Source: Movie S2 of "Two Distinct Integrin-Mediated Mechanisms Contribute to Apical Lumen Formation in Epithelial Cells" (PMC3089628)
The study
The authors deplete individual integrin subunits by retroviral shRNA in MDCK strain II cells (dog kidney epithelium) and grow the cells in 3D gels, where normal MDCK cells form cysts, to ask what each integrin does in cyst formation.

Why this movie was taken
It follows cell divisions over time in a developing cyst depleted of integrin α3 (Itgα3-KD); a companion movie shows control cells. The cells stably express mouse E-cadherin fused to GFP, the only marker, shown here in grey (brighter means more E-cadherin-GFP). They are embedded in basement membrane extract (Matrigel). Single panel, fluorescence microscope with 40x objective and CCD camera, not confocal. Imaged between day 1 and day 6, one frame every 20 min, 302 frames. The printed clock runs from 16:00 to 116:20; it fits hours:minutes at this interval, but its zero point is not stated. No scale bar is visible in the frames shown.

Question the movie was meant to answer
How do the cells divide and become arranged as an integrin α3-depleted cyst grows, and in what directions do the divisions occur?

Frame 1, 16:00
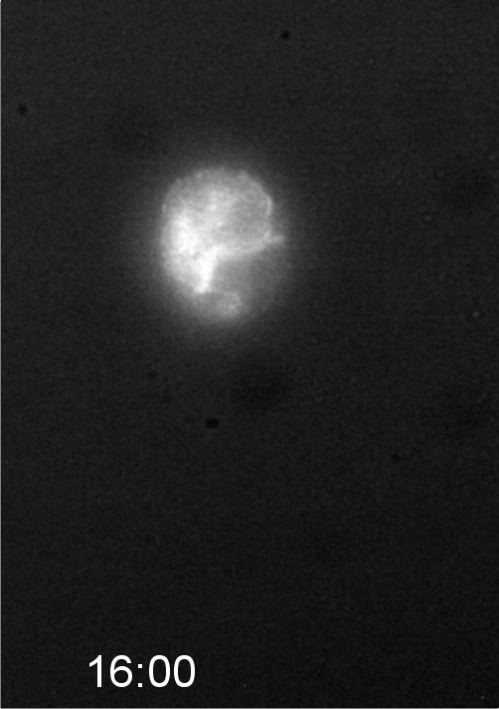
An MDCK cell embedded in basement membrane extract normally builds a hollow cyst by division. Its daughters stay joined by E-cadherin, whose extracellular domains bind between neighbours while its tail links to actin through catenins. Integrins on the outer surface read laminin and collagen in the gel and tell each cell which side is basal, so apical membrane is sent to the centre, where a lumen opens. In control MDCK cysts, spindles usually lie in the plane of the wall, so both daughters stay in a single layer. Integrin α3 pairs with β1 as a laminin receptor; depleting it tests whether this matrix cue is needed to orient divisions and arrange the daughters.

Here the structure is still a compact cluster of a few cells, probably two to four, alone in the gel. E-cadherin-GFP is concentrated along a bent, bright contact that runs inward from the edge and turns, setting a dimmer cell apart from brighter neighbours. The cells therefore already adhere despite the knockdown. The smooth, rounded outline fits cells pulled together by cadherin adhesion and cortical tension. No lumen can be made out, though out-of-focus light could hide a small one, and no division axis can be read yet.

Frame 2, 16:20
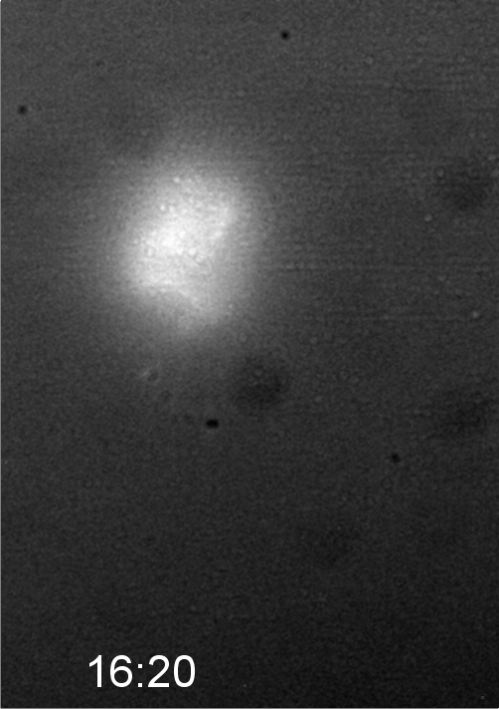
The cluster most likely keeps its adhesion and its cell number over these 20 minutes, and no division can be read. The bent E-cadherin contact and the outer cell edges blur together while the background rises, which points to a change of focus rather than junction loss. Cells dismantling their junctions would be expected to round up or separate, yet these remain one compact mass, with a faint oblique boundary still suggesting an internal contact.

The whole cluster also sits about a fifth of its diameter to one side of its earlier position. Cells in 3D gels can rotate or crawl together, but a control cluster filmed on the same clock also shifts over these first frames, so a small stage or gel movement that carries every cell alike explains this more simply. The small bright specks over the cells belong to the optics and report nothing about E-cadherin traffic. Lumen and division axis remain unreadable.

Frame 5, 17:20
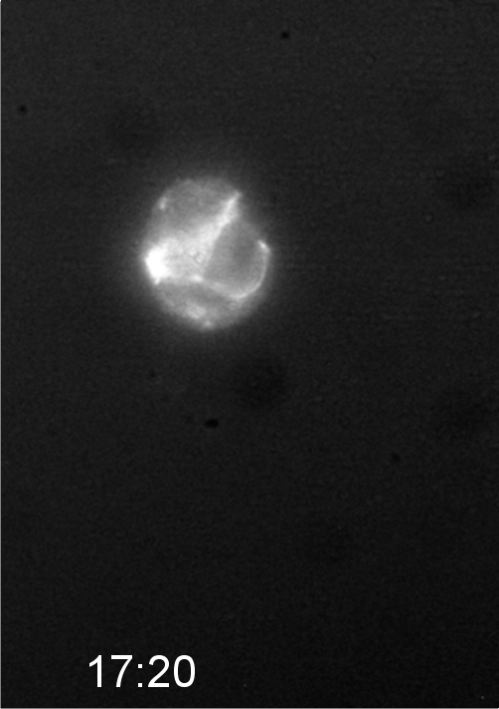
The cluster holds together through extensive E-cadherin contacts, and at least three cells can now be told apart. A straight contact runs inward from the outer edge toward the middle. A second, thinner one crosses the cluster and curves around a dim cell, separating it from the cell below. This bent boundary around a dim cell resembles the one at 16:00, so its return supports the earlier reading that the blur was loss of focus and that the junctions persisted.

The broad, intense E-cadherin patch at the side opposite the dim cell is probably a contact seen tilted or face-on, though locally accumulated E-cadherin is also possible. The outline goes from lobed at 16:40 to smooth and round now. The cells may have shifted or rotated together, but changing focal depth makes this uncertain. No furrow or new partition can be followed, so there is no division to orient. The contacts meet with no clear central gap, so an open lumen is not evident.

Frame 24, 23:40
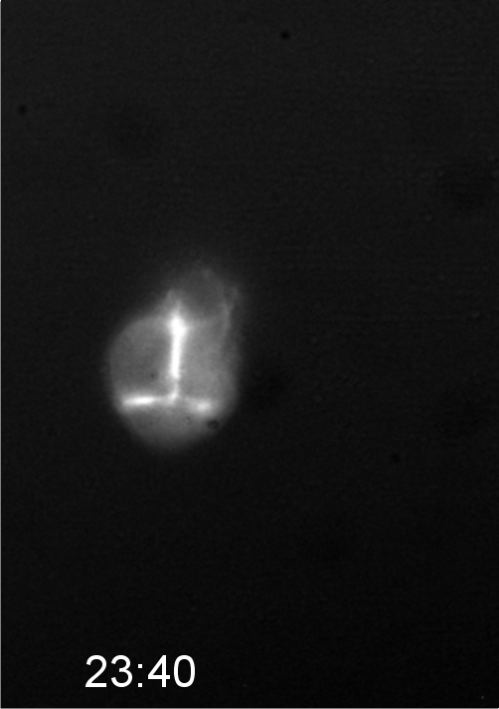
The cells rearrange repeatedly while staying joined, and the cluster now contains at least four: two side by side, one capping them below and a dimmer one protruding above. The round cluster lengthens from about 19:20, and its pattern of E-cadherin contacts changes from hour to hour. That is probably cells turning or sliding past one another, since drift could move the cluster but not reshape it; changing focus adds to the effect.

By 20:40 a thin partition crosses the region where one large dim cell lay at 19:20. It could be a young contact after cytokinesis, but no furrow was caught and rotation could equally bring an older contact into view, so I would not assign a division axis.

The E-cadherin contacts now form sharp, straight lines meeting in a T, as expected for firm adhesions under tension seen edge-on. The long contact between the paired cells shows no gap, so an open lumen is still not evident.

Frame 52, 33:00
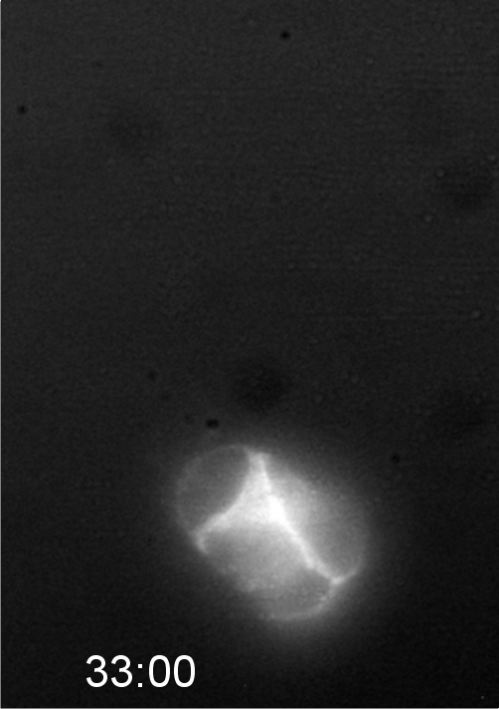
The cells stay attached while they reshape the cluster far more strongly than before, probably by sliding past one another and pulling on the matrix. A protruding group trails the main mass at 25:20, the cluster stretches by 26:40, and by 28:20 two rounded lobes flank a notch. After 30:00 the notch fills and the cells form a smooth oval by 33:00. Cadherin adhesion and cortical tension would draw them together like this.

The cluster also travels a little more than its own diameter, most of it in the few hours before 27:20. A control cluster filmed on the same clock barely moves over these hours, so drift of the stage is an unlikely cause. Crawling on remaining laminin or collagen receptors is plausible, though local slip of the gel cannot be excluded.

The oval is larger, consistent with growth or added cells, and at least four cells are distinguishable. The rounded profiles at 28:20 and 30:00 could include mitotic cells or new daughters, but without a visible furrow they give no division axis. E-cadherin contacts now meet around a broad, bright centre, probably a tilted contact or overlapping cells; no clear lumen has opened.

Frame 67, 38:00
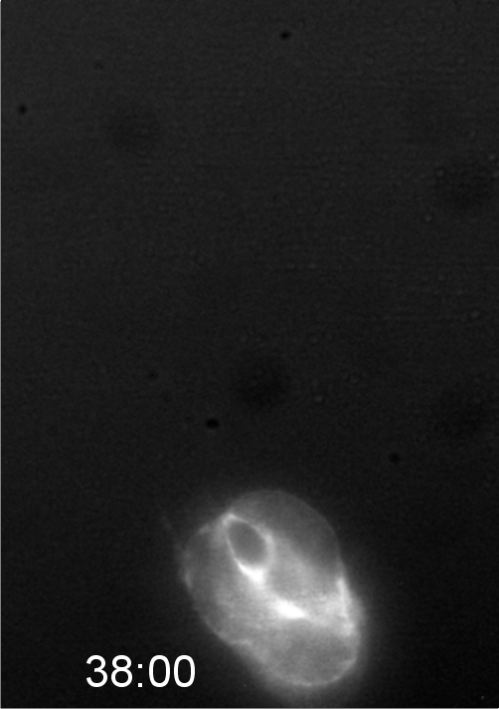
The cells keep exchanging places within one adherent mass, now stacked as well as side by side. By 34:40 E-cadherin contacts outline a large polygonal cell that overlaps its neighbours. Within 40 minutes that outline is replaced by two oblique contacts, and by 37:20 long curved contacts enclose cells nested along the cluster. Such turnover probably reflects actomyosin-driven sliding or rotation that carries cells through the focal plane while cadherin contacts are remodelled. A dim cell or lobe repeatedly bulges from the lower end, at 34:00, 36:20 and again from 37:00 to 37:40, and is mostly drawn back into the outline by 38:00. At least five cells are likely.

A dim round profile has lain in the upper part of the cluster since about 35:40 and by 38:00 is a small oval sharply ringed by E-cadherin, if these are all the same structure. It could be a young lumen, but mature MDCK apical membrane carries little E-cadherin, so the tip of a cell wedged between neighbours, a nucleus-sized dim zone within one cell, or a vacuole fits as well. Lasting more than two hours at one place makes a cell rounded up briefly for mitosis less likely. No furrow is visible, so no division axis can be assigned.

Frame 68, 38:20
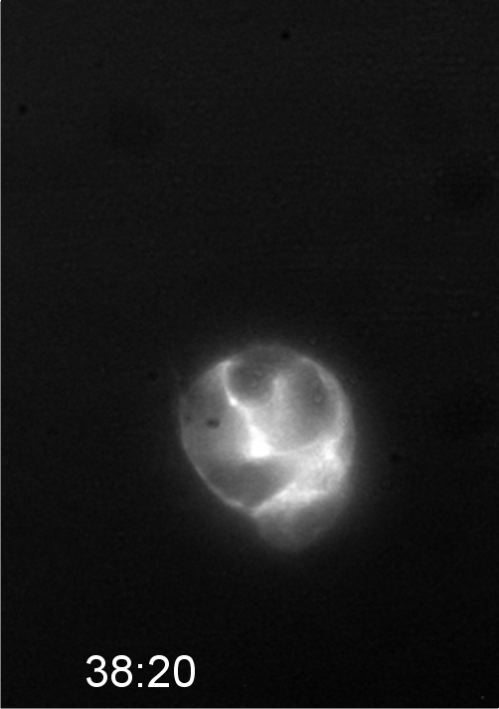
The cells keep their adhesions and main neighbour relations while the section through the cluster changes. The cluster moves most of its own length in 20 minutes, far faster than its earlier travel. It lands back near mid-field, so the stage was probably recentred and perhaps refocused, and I would not count this as migration.

At least five cells are now apparent. The E-cadherin contact from the upper left edge still descends to an intense central patch, now clearly a junction where several cells meet. Below it, sharp borders enclose a wedge-shaped cell, and a dim lobe again bulges from the lower end.

The dim oval ringed by E-cadherin at 38:00 now appears as a wider pocket reaching the outer edge, without a distinct upper border. This weakens the lumen reading and favours a cell wedged between neighbours, though a focus change could also open the ring. The new outlines look like existing cells brought into view; no furrow gives a division axis.

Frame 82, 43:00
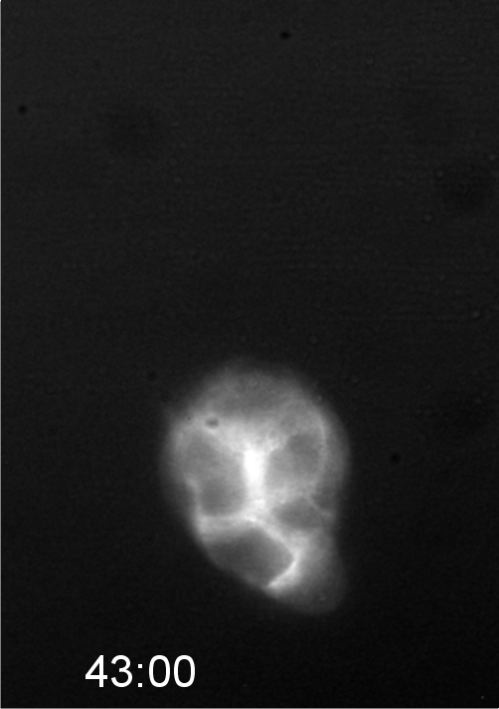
The cells keep rearranging without losing adhesion, and at least six now pack around a shared core. They form a compact ball at 39:00, where straight E-cadherin contacts meet in a Y. From 40:40 the cluster lengthens, and by 41:20 a group of cells bulges from the lower end behind a shallow waist. By 43:00 that group is broadly joined to the main mass again, with one dim lobe still protruding. Contact patterns change within 40 minutes, so cells are probably sliding or the whole cluster is turning, driven by actomyosin and traction on the gel through remaining receptors.

The round, E-cadherin-ringed cell at 40:40 could be entering mitosis, but no furrow or daughter pair follows, so no division axis can be assigned.

An intense, rod-like contact now occupies the core between left and right cells. E-cadherin there suggests lateral adhesion rather than an open apical lumen, and the ringed oval of 38:00 has not become an enlarging cavity. A small lumen hidden by out-of-focus light remains possible.

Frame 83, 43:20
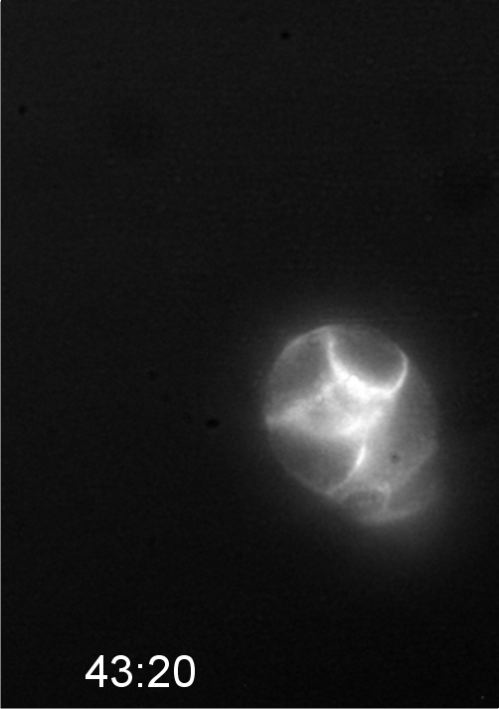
The cells keep one continuous adherent mass, and at least six can still be told apart. Two sit at the upper end, one at the lower left and a large dim one along the right, with a small E-cadherin-ringed profile and a dim lobe at the lower end. The whole cluster jumps by about half its width in 20 minutes while its borders sharpen, so the stage was probably moved and refocused again. The altered contact pattern therefore need not mean that cells exchanged places, although rotation could add to it.

E-cadherin is strong between cells but faint along the gel-facing surface. Cadherin held at contacts explains this by itself, so it does not show normal apical–basal polarity. The core rod of 43:00 has given way to a broad bright patch, probably tilted contacts or overlapping cells, with no clear cavity. The upper right cell bows into its neighbours, perhaps from higher cortical tension or pre-mitotic rounding, but no furrow gives a division axis.

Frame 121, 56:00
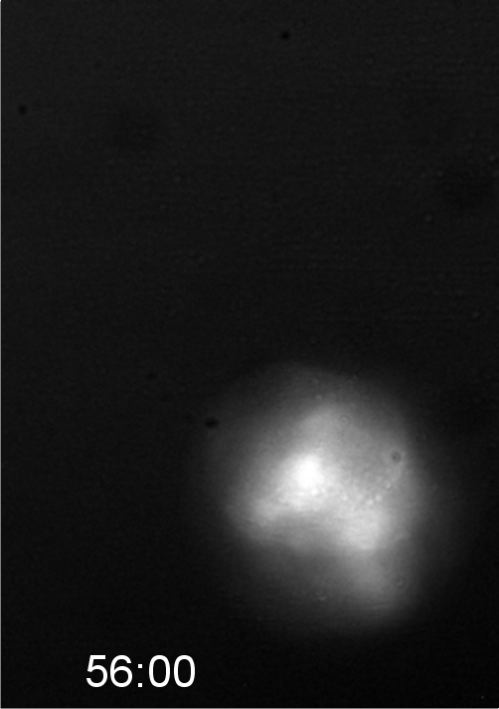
The cells draw into one compact ball, keep turning over their contacts inside it, and push groups of cells outward and back. The lower lobe is no longer visible by 44:00, within a smooth round outline. By 47:40 that outline has hardly changed, yet a long curved E-cadherin contact encloses a cell group nested within the ball. Whole-cluster rotation or sliding is therefore likely, although a focus shift could also expose other contacts.

At 49:20 one large rounded cell, or a group seen as one, bulges from the lower right. By 49:40 smaller profiles with a contact between them lie there. That could be a division, but no furrow is seen, and turning cells would give the same picture, so no axis can be assigned. The outline is notched on the upper left at 50:20 and rounds up again, as expected where cells pull unevenly on one another.

The cluster is about 7% wider by 49:40 than at 43:40, a modest gain that fits growth. E-cadherin facets converge on a bright core with small dim pockets at 50:00–50:20, which could be cell tips or tiny lumens; none develops into a clear cavity. The contacts lose sharpness gradually after about 50:40 and blur by 56:00 as the mass leaves focus, so junction loss should not be inferred, nor any further growth measured.

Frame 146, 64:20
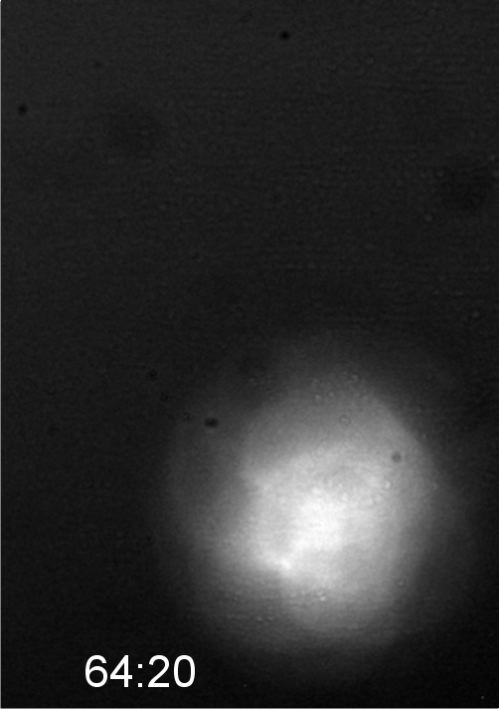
The cells stay joined in a single thick mass and probably keep turning or sliding around one another, while the mass becomes broader and brighter. The E-cadherin-rich core changes from a three-armed shape at 56:00 to a compact block by 57:20, with dim rounded lobes to its left and below. By 58:40 a broad dim lobe lies above it, and by 63:00 the core sits nearer the lower end. Focus alone would not readily move the core relative to the lobes this way, so actomyosin-driven rearrangement is likely.

Growth and added cells would explain the wider mass at 64:20, although defocus exaggerates its size, and cells can no longer be counted. The dim lobes are probably outer cells with much gel-facing surface and few contacts in view, while contacts stacked in depth brighten the core. A small, intense E-cadherin focus at the lower left may be a junction where several cells meet.

No central cavity appears, but overlying fluorescence could fill one in. No furrow or daughter pair gives a division axis.

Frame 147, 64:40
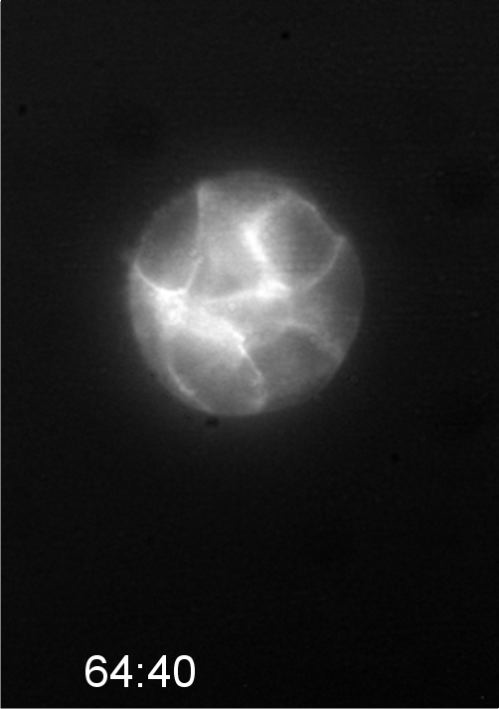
The cells form a tightly adherent, nearly spherical ball, and at least seven can now be told apart. The jump in position together with suddenly sharp borders within 20 minutes points to another stage move and refocus, so neither migration nor new junction assembly need be inferred. Compared with the last sharp views near 50:00, the ball is about a fifth wider. The mass therefore did grow while it was blurred, and with the higher count this supports added cells, although their divisions were not seen.

Thin E-cadherin contacts run inward from the periphery, bounding large, dim cells at the upper left, upper right and lower end. Contacts bow around these cells, as unequal cortical tension would produce, and the smooth outer contour fits tension across the whole ball. Intense patches at the left and centre are probably tilted contacts or multicellular junctions. Cells and E-cadherin borders occupy the middle, with no clear lumen. In a control cyst at this clock time, straight contacts radiate around a dim central gap; here they run at mixed angles. The rounded upper right cell could be pre-mitotic, but no furrow gives a division axis.

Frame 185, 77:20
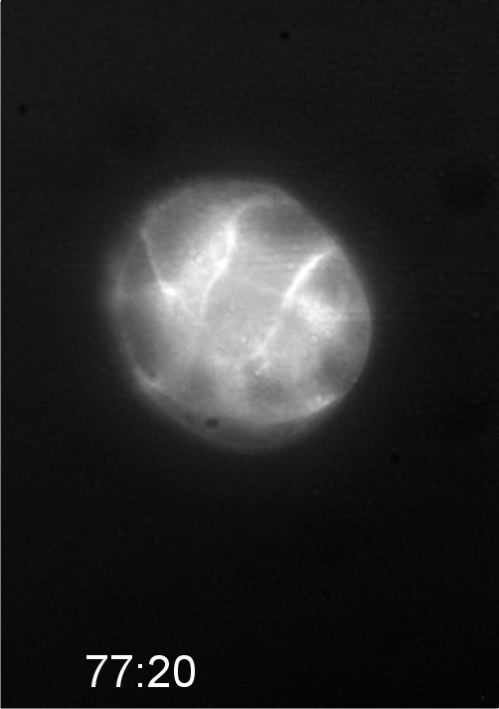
The cells keep turning over their contacts within one adherent ball that has also grown. It is about a tenth wider than at 64:40 with several borders still sharp, and at least eight cells can be told apart at 71:00, which fits added cells.

E-cadherin contacts change pattern from frame to frame, and after an hour the arrangement is hardly recognisable. In a control cyst filmed over the same hours, contacts keep their places longer. From 67:00 to 68:20 a round body about half as wide as the ball, completely ringed by E-cadherin, lies among smaller cells; faint lines cross it at first, so it may be overlapping cells. By 69:00 smaller cells and straight contacts have replaced it. At 73:00 a large rounded cell lies at the upper edge, and at 73:20 two rounded profiles flank a bright contact there. This could be a division, but the profiles cannot be matched to one mother, so no axis can be assigned.

A sharply rimmed, dim profile persists from 73:40 to 76:00 while it sweeps from above the centre, past the right side, to below it. Such an arc fits turning of the mass, or of the cells in focus. The profile could be a cell, a vacuole or a small lumen; it is no longer recognisable at 77:20, so a stable, expanding lumen is not established.

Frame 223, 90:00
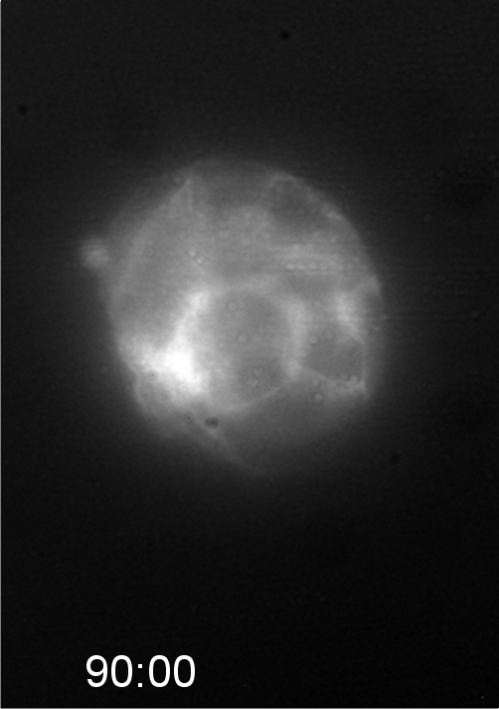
The cells keep turning over their contacts without loosening the ball, which widens by roughly a tenth and probably gains cells. A large rounded profile first seen near 78:40 moves from the upper part to the centre and lasts until about 80:20. At 81:40 about nine cells are distinguishable, with one polygonal cell in the middle enclosed by neighbours through sharp E-cadherin borders. That cell could lie inside the mass or be an outer cell seen face-on. Within 40 minutes this mosaic is gone.

One E-cadherin-bright cell or contact can be followed. It travels from the upper left at 82:40 through the centre near 84:20 to the lower right by 85:20, more than half the ball's width, while the outline stays in place. A similarly bright region passes from upper left to lower left between 87:20 and 89:20. Cells are therefore being carried through the mass, by rotation or sliding.

Where the first bright region arrives, a round cell with an intense rim lies at 85:40–86:00. It could be mitotic, but it is lost within 20 minutes among oblique contacts, and no furrow or daughter pair can be matched to it, so no division axis can be assigned.

The large round profile now near the centre could be a rounded cell or a lumen. It is no darker than neighbouring cells, so a stable cavity remains unproven. A small body newly outside the left edge could be a bleb or shed fragment.

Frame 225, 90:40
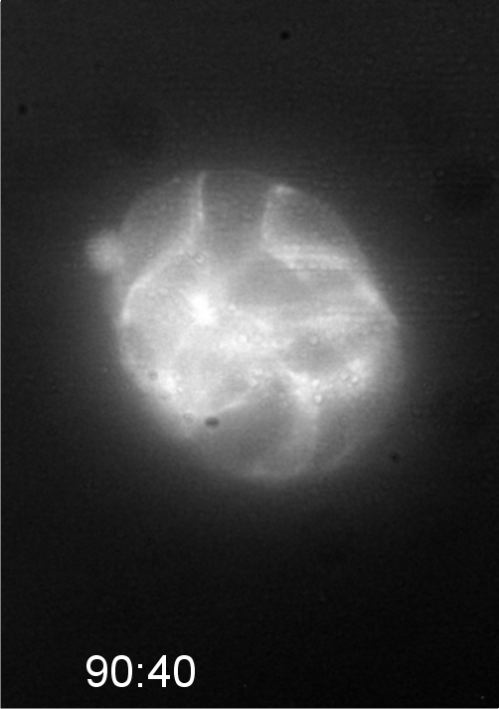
The ball keeps its adhesions and overall size while a different layer of cells comes into view. The large round profile near the centre does not last: its interior brightens by 90:20, and by 90:40 only part of its lower border remains recognisable. A fixed cavity would have to leave focus to vanish this fast, so this further weakens the lumen reading without excluding it. More likely a rounded cell moved or was overlain by neighbours.

The E-cadherin contact at the upper left sharpens where it already was, and a second appears beside it, flanking a dim cell that tapers inward from the surface. Another curved contact now borders a dim cell at the lower end. Refocusing explains much of this, with cell sliding adding to it. The small body stays at the same place on the left edge as the ball shifts slightly, suggesting attachment and arguing against a large in-plane rotation. No furrow precedes the new borders, so no division axis can be assigned.

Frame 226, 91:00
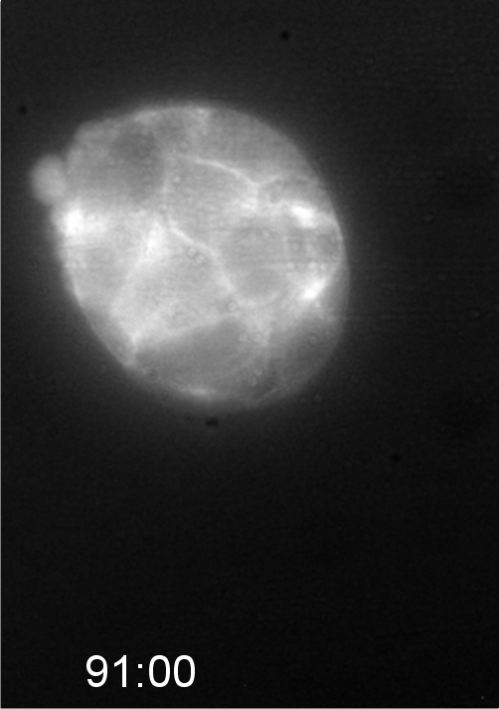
The ball keeps its size, smooth outline and adhesions, and a mosaic of at least nine cells is now in view. It jumps by about a quarter of its width while thin borders sharpen across its middle, so another stage move and refocus explains most of the change. The small body keeps its position relative to the ball, which confirms that it is attached and again argues against in-plane rotation. Its rounder, sharper outline fits a bleb or an extruded fragment, still undecided.

E-cadherin contacts meet at three-way junctions around polygonal cells in the middle, as expected where tension is balanced between adhering neighbours. The dim cell at the lower end remains, bounded by an oblique contact, so part of the arrangement carries over. Cells crossing the middle give no sign of a lumen, but if this is the wall seen face-on, a cavity could lie beneath it. No furrow is visible, so the new borders give no division axis.

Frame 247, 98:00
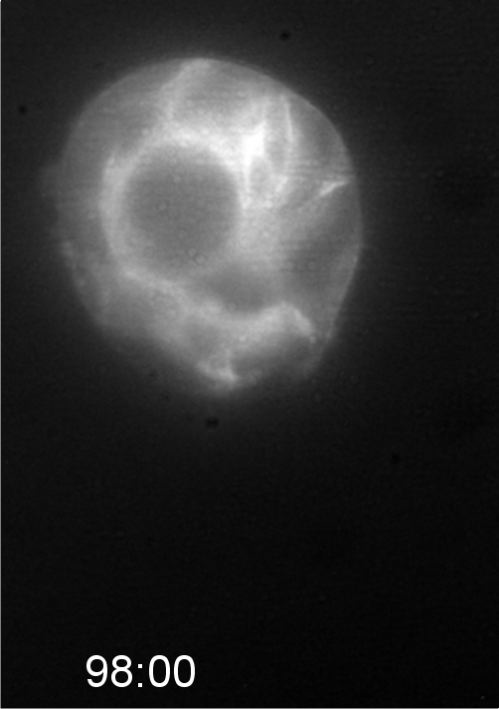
The ball now contains a large, smooth, round space about a third of its width, off-centre and bounded by a broad E-cadherin-rich layer. It is darker than the earlier transient profiles. It takes shape within an hour: nothing comparable is seen at 96:40, a curved dim band lies there by 97:20, a dim oval by 97:40 and a circle by 98:00. A cavity or vacuole swelling under fluid pressure would look like this, but so would a large, weakly labelled rounded cell, or either one turning into focus. In control cysts the lumen is an irregular central gap on which radial contacts end. This space is round and off-centre, with no such contacts around it, so it does not look like a normal lumen. A smaller dim pocket below it could be a second cavity.

Before this, the cells kept changing their contacts. By 93:20–95:40, several E-cadherin borders ran inward from the surface, separating wedge-shaped outer cells around a bright core, as in a wall forming around a centre, but the arrangement did not hold. The lower end has since become uneven, probably from local sliding or uneven tension; blebbing at the surface also accompanies cytokinesis in controls, but no furrow is seen here. The attached body broadened into several lobes by 92:00 and then faded at the left edge, probably leaving focus. No daughter pair gives a division axis.

